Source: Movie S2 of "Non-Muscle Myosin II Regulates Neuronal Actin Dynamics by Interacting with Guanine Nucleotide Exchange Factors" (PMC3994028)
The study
The authors culture hippocampal neurons from embryonic day 18 rats and ask what non-muscle myosin II, a contractile motor protein, does for the shape of growth cones (the motile tips of extending neurites) and of the distal axon. They also study its relation to guanine nucleotide exchange factors, the proteins that activate Rho GTPases.

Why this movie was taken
It follows living cultured neurons exposed to 50 µM blebbistatin, a drug that inhibits the ATPase activity of myosin II. Imaging was on an Olympus IX81 inverted microscope with a CCD camera. The picture is greyscale with a relief look like transmitted-light contrast; no fluorescent marker is mentioned. Single panel with black side borders. The printed clock runs from 00:00 to 44:30 (apparently min:s; the caption says cells were monitored for 1 h). The label "Added Blebbistatin" is absent in the first frame and present in the last; the exact moment of addition is not stated. White arrowheads were added by the authors. No scale bar is visible.

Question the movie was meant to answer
Does the shape of the neuron, particularly along the distal axon, change when myosin II is inhibited, and if so where and how?

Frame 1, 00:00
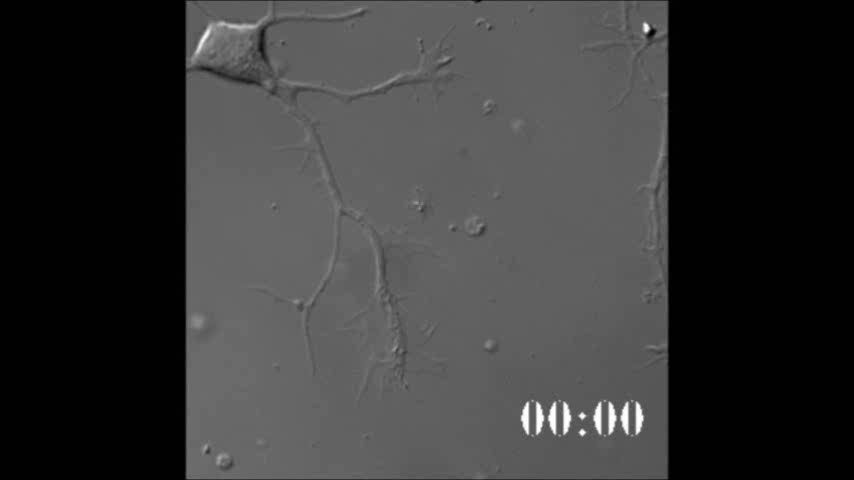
A young hippocampal neuron is extending several neurites across the culture surface, each shaped by a balance between actin assembly, which pushes the membrane outward, microtubules, which fill and stiffen the shaft, and myosin II, which pulls on actin filaments. In growth cones generally, myosin II helps drive retrograde actin flow and supplies the compression that bundles microtubules at the growth cone neck (PMC7563147); along the shaft, actomyosin tension is thought to keep the neurite narrow and limit side protrusions. Blebbistatin holds myosin II in a low-affinity, weakly actin-bound state (PMC4886532), so the experiment asks which parts of the neuron's outline depend on that pull.

No drug label is present yet, so I take this as the baseline. The soma is angular, with taut edges drawn out into its neurites, consistent with cells under tension and well attached. One neurite ends in a small growth cone bearing finger-like filopodia. The longest, probably the axon, already carries two clear side filopodia and some short spikes before it forks. One daughter is thin and smooth and splits again, while the other is thicker and becomes granular distally, with fine filopodia and faint, flat membrane along its sides. Both the shaft before the fork and the distal stretch are therefore protrusive before treatment, and any drug effect must be judged against them. A single frame cannot show whether any tip is advancing.

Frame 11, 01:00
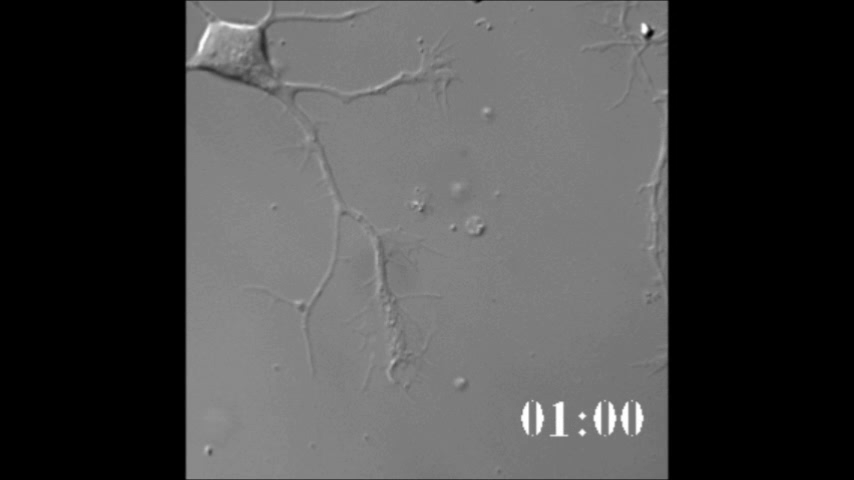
The neuron is remodelling its actin-rich edges while its core stays put. Within a minute by the clock, the growth cone of the short neurite loses its thick tip process and now bears a spray of thin filopodia, one reaching sideways. Along the granular distal axon, one side filopodium has lengthened into a straight spike, while another near the tip has shortened. The axon tip itself has opened into a hooked, loop-like outline, and the uppermost neurite has put out a finer, longer tip.

Simultaneous gain and loss fits ordinary filopodial turnover, in which assembly at the tip competes with retrograde flow. The soma, shafts and thin axon branch barely change, as expected if microtubules and adhesion hold them.

No drug label has appeared, so I would not credit this to myosin II inhibition, although the illumination shift and displaced floating particles could mean the dish was handled. It mainly shows how mobile these edges are.

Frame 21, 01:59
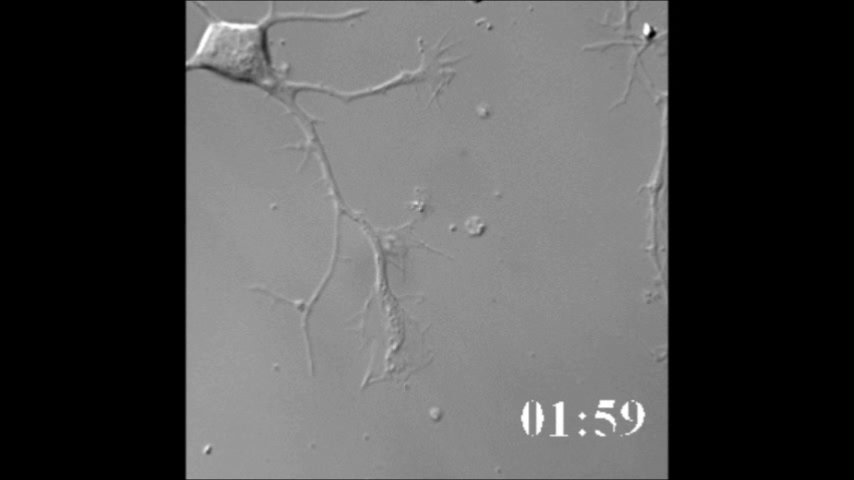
The thick axon branch keeps rebuilding its edges along its length, not only at its tip. At its proximal bend, the flat, faint membrane has gathered into a raised, ruffled patch, and filopodia there now reach farther out, one toward nearby debris. This probably reflects local branched-actin assembly, with membrane folding up where it is poorly attached. Farther along, the straight side spike has been largely withdrawn, while processes on the opposite side look thicker, as if neighbouring filopodia had merged. The hooked tip has given way to a broad, angular edge running to a pointed side process.

Elsewhere, the short neurite's growth cone rearranges its filopodia, the uppermost neurite loses the fine tip it had just extended, and a small ruffle appears where the soma meets its neurites. Shafts and the thin branch hold nearly still.

Still without a drug label, these reversals support baseline turnover: a single ruffle or spike later on would be weak evidence of myosin II inhibition.

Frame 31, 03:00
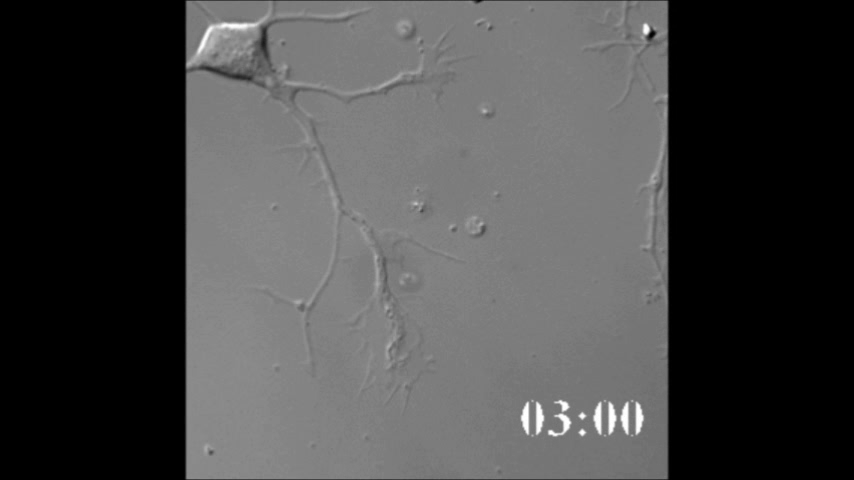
The thick axon branch takes down the protrusions it has just built and rebuilds elsewhere. At its proximal bend, the ruffled patch has flattened to a faint edge and the filopodium reaching toward the debris is gone, while its neighbour has lengthened slightly into a long, straight process. This fits local actin supply and adhesion favouring one protrusion as another collapses; the round body now just beyond the bend is out of focus and probably floating, not a new ruffle.

At the axon tip, the angular edge has broken up into several filopodia, some pointing farther forward, as if assembly had shifted from a sheet to bundles. The granular core ends at about the same level, so the organelle- and microtubule-rich region has not clearly followed.

The short neurite's growth cone loses filopodia on one flank but extends one forward. Soma and shafts hold their shape. With no drug label yet, this remains baseline turnover, including complete loss of a ruffle within a minute.

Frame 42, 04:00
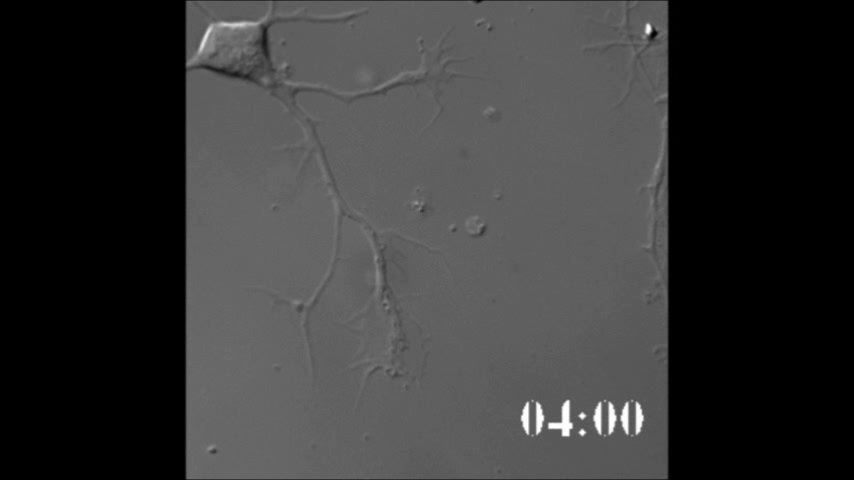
The axon's growth cone is shifting protrusion from its front to its flank. The forward filopodia of a minute ago are largely gone, and a thick, curved process now springs from the end of the granular core and splits into side branches. This could be filopodia bundling together as the sheet between them withdraws. The core ends bluntly at only slightly beyond its former level, so the axon has made little net advance.

At the proximal bend, the long filopodium has kinked near its end, perhaps because its tip came loose while a point along it stayed attached. The shaft just beyond looks smoother and less beaded, probably because its membranous contents have shifted.

The short neurite's growth cone does the reverse, sending one filopodium farther forward and a longer, bent one sideways. Without myosin inhibition declared, each tip seems to be controlled locally. The field has dimmed and floating bodies have moved or vanished, so handling is possible, but there is still no drug label.

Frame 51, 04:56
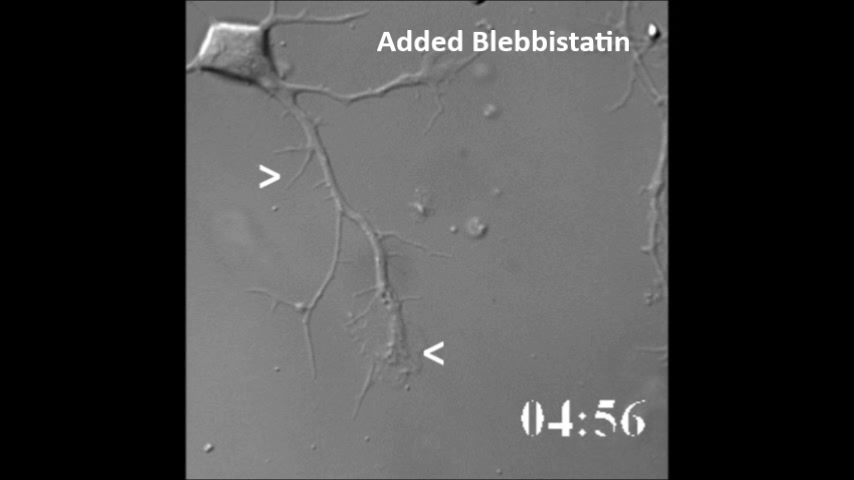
Blebbistatin has now been added, as a label that first appears over the held 04:00 picture announces, and within the first minute the axon's growth cone is losing relief. The granular core looks flatter and broader near its end, and the thick curved process has straightened into a single spike, but the fan of membrane around it is about as wide as before. The short neurite's growth cone has swapped several fine filopodia for a sheet-like web and one stout process, although the label hides part of it. Weaker actomyosin pull and less actin bundling would predict such flattening, but earlier minutes showed similar reversals, the field and focus shift slightly here, and the drug may only be starting to act.

Along the shaft before the fork, where the authors point, the two main side processes have been present since the first frame. The upper has not lengthened; the lower is about a third longer than a minute ago and nearly twice its first length, having begun to grow before the label. That is what reduced cortical tension might allow, but it is also ordinary growth already under way. The soma and thin branch keep their shape, suggesting that microtubules and adhesion still hold them. Only persistence will separate a drug effect from turnover or handling.

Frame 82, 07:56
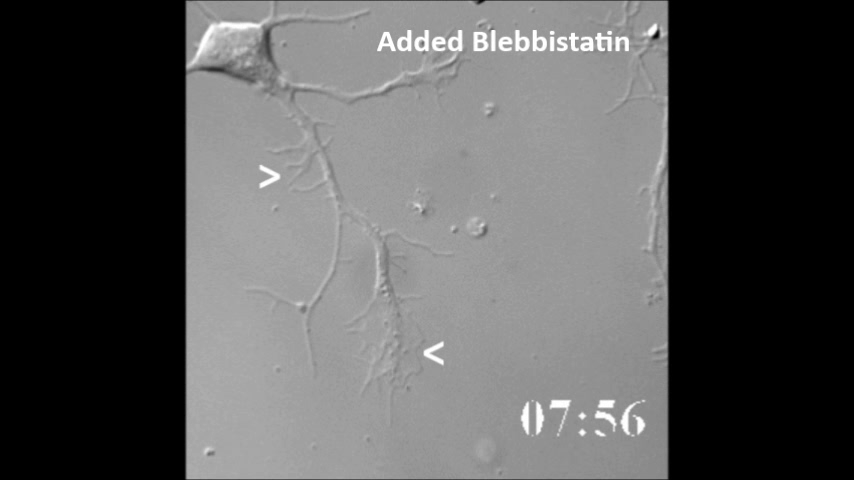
The neuron puts out more side protrusions before the fork, and its distal axon flattens. Along the shaft before the fork, two main processes have become about four longer, bent or branched filopodia, building over about three minutes. This fits blebbistatin relaxing cortical actomyosin so that actin assembly can push outward, although brighter illumination makes fine processes easier to see.

The distal axon throws out a few stout fingers in the first minute, then flattens into a thin, many-pointed sheet with a new filopodium in front. The sheet covers about the same width as before the drug; what changes is the granular core, which loses its raised, continuous ridge and breaks into scattered beads. Weaker actin compaction probably lets its organelles splay apart without the whole cone widening. Just past the fork the shaft turns thin and beaded, so its contents or cortex may be redistributing.

The short neurite's growth cone also becomes ragged and branched, and the soma's base roughens. The thin branch hardly changes, so sensitivity is regional. Without a vehicle control here, an effect of adding medium remains possible.

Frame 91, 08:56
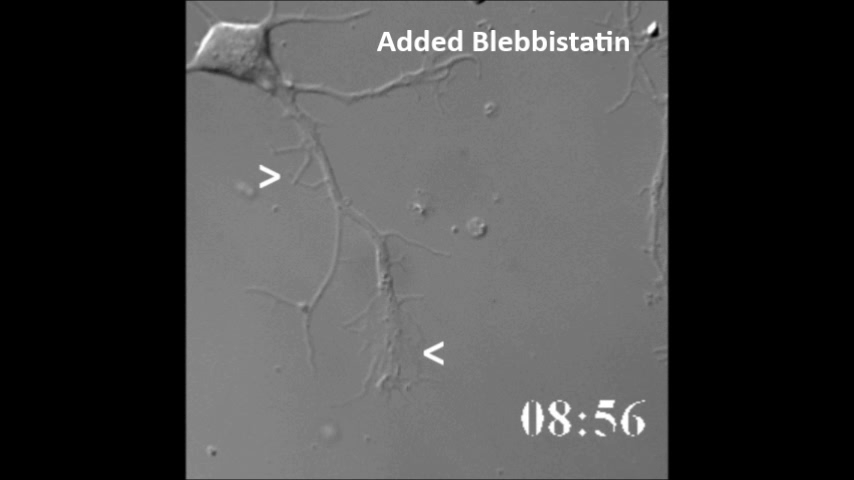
The neuron still turns over its protrusions under blebbistatin, so weaker myosin II pull has not locked it into a spread state. Along the shaft before the fork, the crowded filopodia thin to about three main processes, the lower two now touching at their tips, while on the opposite side one spike withdraws and one stays. Dimmer illumination hides some fine tips, but this still weakens the case for a simple, cumulative loss of restraint. Retraction can continue because actin disassembly and membrane tension do not require myosin II.

The axon's growth cone keeps its breadth. Its leading filopodium disappears while a long, curved process extends from one front corner and the end of the core rises into a ruffle, probably because actin assembly has moved along the edge. The short neurite's ragged web gives way to a smooth, hooked process, perhaps through filopodial bundling.

Past the fork, the beaded shaft becomes smooth again except for a round body at the fork itself, so that beading was transient, probably shifting contents. The thin branch remains stable.

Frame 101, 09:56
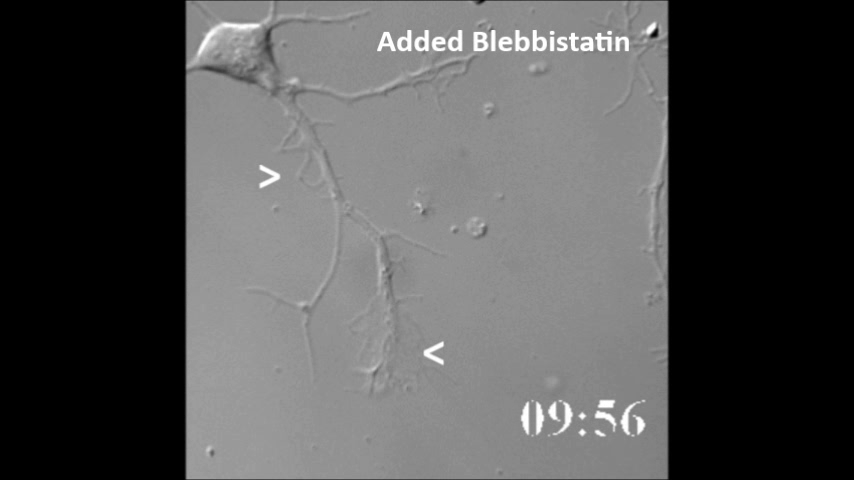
The neuron keeps its actin edges flat and branching while single filopodia come and go. Along the shaft before the fork, a new oblique process meets the long horizontal one to enclose a triangle, and the lower pair, already touching a minute ago, has rounded into a loop; the spike on the opposite side persists. Slack filopodia may buckle or fuse when actomyosin no longer holds them taut, but a tip caught on the surface could bend the same way. A new process so soon after the last minute's thinning suggests that this region stays prone to protrusion.

The axon's growth cone withdraws its long corner process and, on one flank, joins separate filopodia into a scalloped edge with a thick fold in front. On the other flank, a thin veil with fine radial ribs spreads outward. The granular core has drawn into a narrower cord, so its earlier loosening was not permanent. Peripheral spreading therefore does not require the core to splay.

The short neurite replaces its hook with a branched web, partly hidden by the label. The soma and thin branch barely change.

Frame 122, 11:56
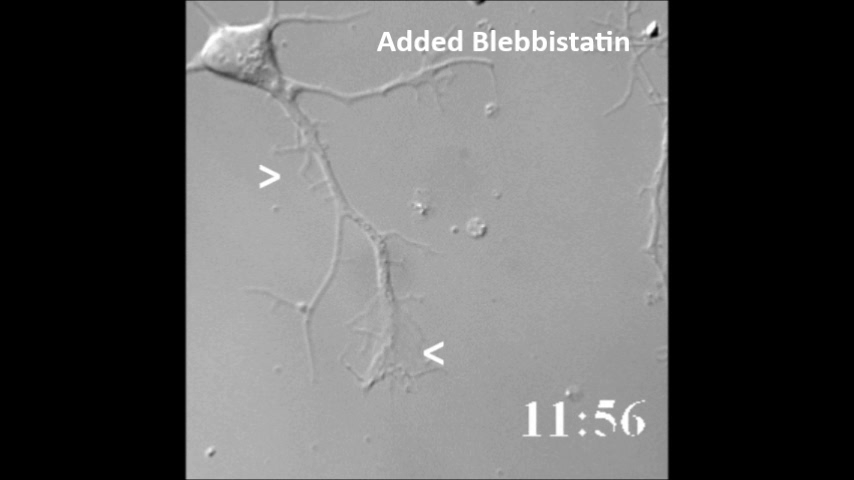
The neuron is taking apart some of its actin links while keeping its protrusive regions active. Along the shaft before the fork, the triangle and loop open within the first minute, leaving separate straight and bent filopodia, with short spikes nearer the fork. The earlier contacts were therefore probably temporary crossings or adhesions, not lasting fusion.

The axon's growth cone first gathers its front into a ragged, ruffled rim, then spreads it into an angular edge with long processes at both corners. Its flanks stay veiled and ribbed, and neither the front nor the body of the fan extends beyond its earlier limits: actin assembly is redrawing the edge rather than lengthening the axon or lastingly enlarging the cone.

The short neurite is the tip that grows. It trades its web for a smooth, slender process that lengthens over these two minutes, then sends a filopodium sideways to a particle, so reduced myosin activity still permits a tip to narrow and advance. In other work blebbistatin speeds the growth of minor neurites (PMC7563147), but one tip cannot show that here. Beading returns past the fork. The thin branch holds, keeping the small side spurs it had earlier, and the soma's outer corner begins to draw in slightly.

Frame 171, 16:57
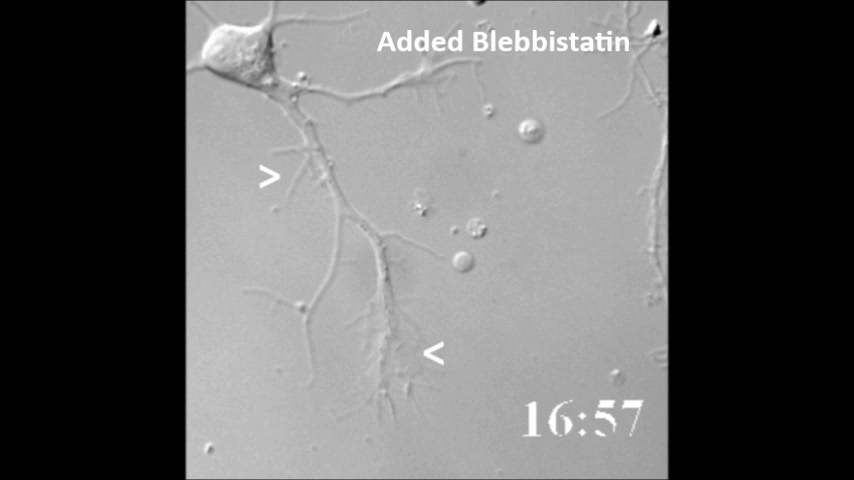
The axon's growth cone pushes its front forward, but the shaft has not clearly lengthened. Within a minute the angular rim frays into forward-pointing fingers; the cone spreads again, narrows by the third minute, and ends with several fingers well ahead of the old rim. These fingers reach no farther than leading filopodia did earlier in the movie, and the granular core, now a long, straight cord, stops at about the same level as before. Actin has probably re-extended over ground already explored, with organelles and microtubules lined up behind it but not yet following. Slower retrograde actin flow could favour such protrusion, as could ordinary turnover. Faint veils persist along the flanks.

Along the shaft before the fork, filopodia cross into a closed outline again, then separate, and one straightens and lengthens to reach a particle. The long process at the proximal bend persists and thickens, as if stabilizing. The short neurite's tip pulls back slightly while again sending a filopodium to its particle.

The soma is changing too: its outer corner draws in a little farther and its angular outline rounds, while its base grows knobbly with small rounded bodies, perhaps ruffles or blebs. Lower cortical tension or weaker adhesion could do this, although floating debris is passing and the focus has shifted. The thin branch nearly holds.

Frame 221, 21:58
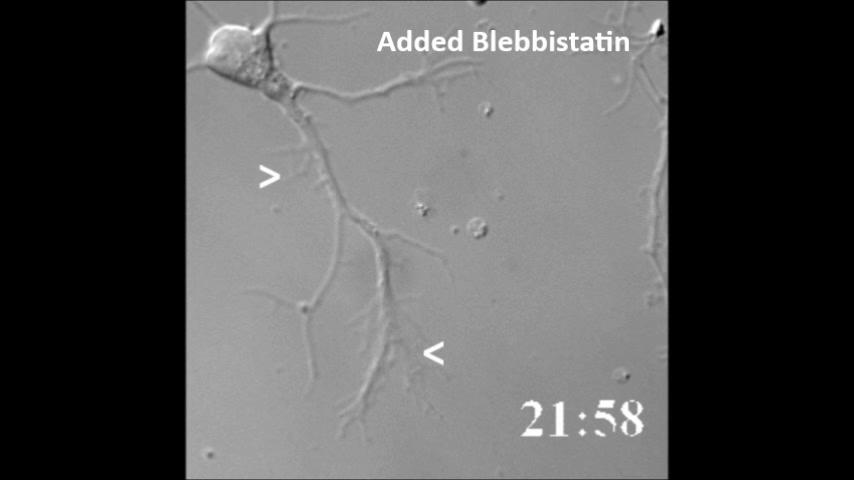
The axon is turning and consolidating while it grows, so myosin II inhibition has not stopped it from forming a shaft. The growth cone narrows to a spike angled toward the thin branch's side, splays back into fingers within a minute, then narrows again in the same direction. It ends as a smooth, tapered cord with a forked tip, modestly farther out. Microtubules probably entered one side of the cone and bundled there. The opposite flank remains as a ragged, filopodia-bearing fringe, perhaps the start of a branch or simply territory left behind. Fainter flanking veils suggest withdrawal, although dimming and soft focus hide thin membrane.

Along the shaft before the fork, filopodia behave individually: the one that had reached a particle lets go, bends, re-extends and shortens, while its horizontal neighbour grows about a quarter longer. The short neurite likewise loses its particle contact, and a second process grows out alongside its curved tip, so the end looks forked. By contrast, the process at the proximal bend persists with a fine bent extension. The small bodies at the soma's base give way to a rounded swelling, possibly from a relaxed cortex or shifting cytoplasm, and the soma's outer corner draws in slightly more. The thin branch is not quite still: its forward daughter has lengthened by about a tenth.

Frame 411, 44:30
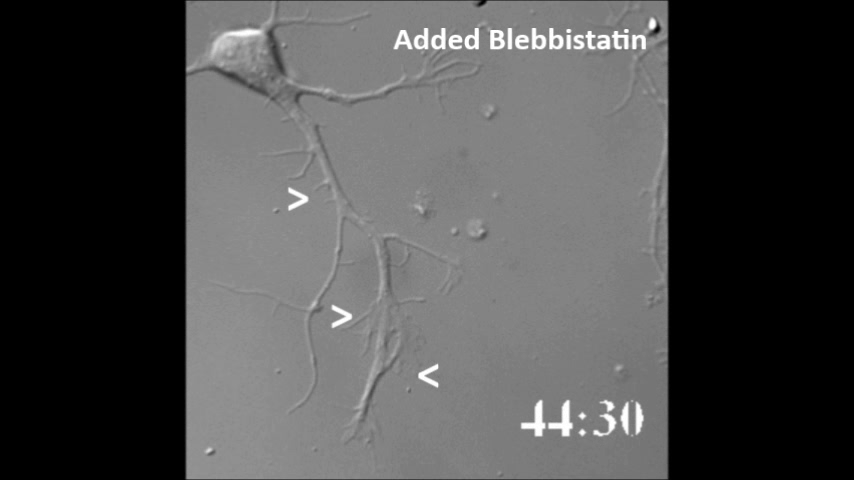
The neuron has turned some of its protrusions into longer-lived structures while myosin II is inhibited. The process at the proximal bend stays about as long as it was early on, but by 29:21 it carries a side filopodium that loops back to the main shaft, and in the last few minutes its bent tip breaks into several filopodia, like a small growth cone. It resembles a collateral branch, probably entered by microtubules, though none are visible here. It also looks thicker, but neurites were brought into sharper focus between 24:58 and 29:21, which exaggerates this.

The main axon consolidates. By 29:21 its smooth cord occupies ground that held only forked filopodia at 21:58, about half a soma-width farther; it then mostly holds, with filopodia flickering at its tip. Its far flank withdraws, and at about 38–40 min the nearer fringe gathers into a second cord that loops back to the shaft, perhaps a splayed microtubule bundle zipping up.

The thin branch grows late: after a pause, from about 38 min both daughters extend, the lateral one ending about half longer than at 21:58. Before the fork, a few filopodia keep the same roots from 29:21 onward, some looping temporarily. The short neurite's two curved processes join into a loop, and its side filopodia barely move.

The swelling at the soma's base is gone, while the outer corner stays drawn in. Without a control, stabilized side processes fit reduced actomyosin restraint but do not prove it.

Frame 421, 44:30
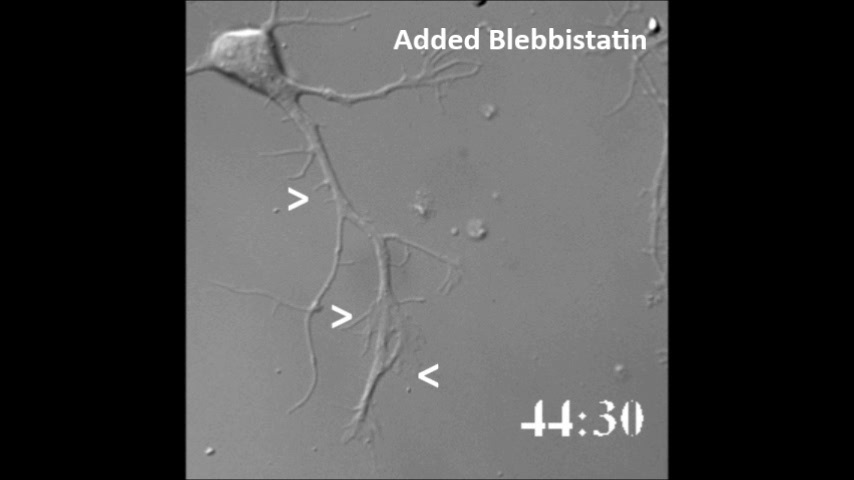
The neuron shows no new behaviour here: the clock still reads 44:30, and every filopodium, branch and growth cone keeps its outline. This is almost certainly the same image held at the end of the movie. In living cells whose filopodia have been changing within a minute, such stillness should not be read as stabilization, or as blebbistatin freezing actin.

The held view therefore adds no time to the record. It leaves the axon with filopodia along the shaft before the fork, a collateral-like process at the proximal bend, and a split, fringed distal segment, the places the authors mark, while soma and main shafts remain intact. That pattern fits myosin II normally restraining side protrusion and keeping the distal axon compact. Whether the outline would recover after drug removal, or keep branching, is not shown.

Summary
The neuron's outline reflects actin assembly pushing membrane outward, microtubules filling the shafts and, from other work, myosin II pulling on actin and compacting microtubules at the growth cone neck (PMC7563147). Before the drug (00:00–04:00), growth cones and distal axon already exchange filopodia and ruffles within about a minute, and side filopodia already stand on the shaft before the fork, while main shafts hold steady. The label appears over the held 04:00 image; 04:56 is the first new image under it. Filopodia before the fork lengthen and branch by 07:56, though some withdraw by 08:56. The distal axon's raised granular core flattens and scatters (07:56), within a fan no wider than before, then lines up again (09:56). The short neurite extends a slender tip (10:56–11:56). The axon's front re-extends over explored ground (16:57), tapers into a cord by 21:58 and consolidates about half a soma-width farther by 29:21. A fringe gathers into a second cord at about 38–40 min. The process at the proximal bend ends with its own small growth cone, and the thin branch lengthens late. Retraction, consolidation and growth therefore all continue with myosin II inhibited, while main shafts stay intact.

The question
Partly. After blebbistatin the shape changes, most clearly along the distal axon: its granular core flattens (04:56–07:56), and its tip later becomes smooth, partly split cords (21:58–44:30). Filopodia before the fork become longer or more branched at times (07:56, 09:56), and later keep the same roots for many minutes (29:21–44:30); the process at the bend becomes branch-like. This fits myosin II normally limiting side protrusion and keeping the distal axon compact. However, side filopodia and a broad, ragged distal axon exist at 00:00–04:00, the fan does not widen beyond that, and the lasting changes could be ordinary growth. The late images are also in sharper focus than those before 24:58, so thicker or clearer processes at the end are partly optical. With one neuron, a four-minute baseline, variable illumination and no vehicle or washout (the paper's other movie is also blebbistatin-treated), the cause is not settled.

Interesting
1. The process at the bend that becomes branch-like was already present, and about as long, before the drug (03:00). What changes is that it persists for 40 minutes, gains a side filopodium looping to the shaft by 29:21, and sprouts a many-fingered tip only in the last few minutes. Myosin inhibition may stabilize existing filopodia more than create new branch sites. I am confident that it persists, but unsure why. Imaging labelled actin and microtubules, with vehicle controls, would show whether microtubules enter such processes more often.

2. The soma's outer corner, opposite the axon, begins to draw in by 11:56, and by 21:58 has moved by roughly a sixth of the soma's width, well beyond field drift; it then largely stays there. The soma may be losing adhesion or tension, or moving toward the axon. I am fairly sure of the shift, less sure of the rounding that accompanies it, because focus changes too. Tracking the nucleus, adhesion markers and traction forces through washout would help.

3. The forward thin daughter lengthens between about 12 and 22 min, pauses until about 37 min, then grows again with its lateral sister. The thick branch's cord also mostly holds still from 29:21 to about 37 min and reorganizes at 38–40 min. The branches therefore seem to pause and resume together, which argues against simple competition for microtubules or cargo and hints at a shared supply or a shared response. I am moderately sure of the timing, with 24:58–29:21 unrecorded. Imaging organelle traffic in many neurons could test this.

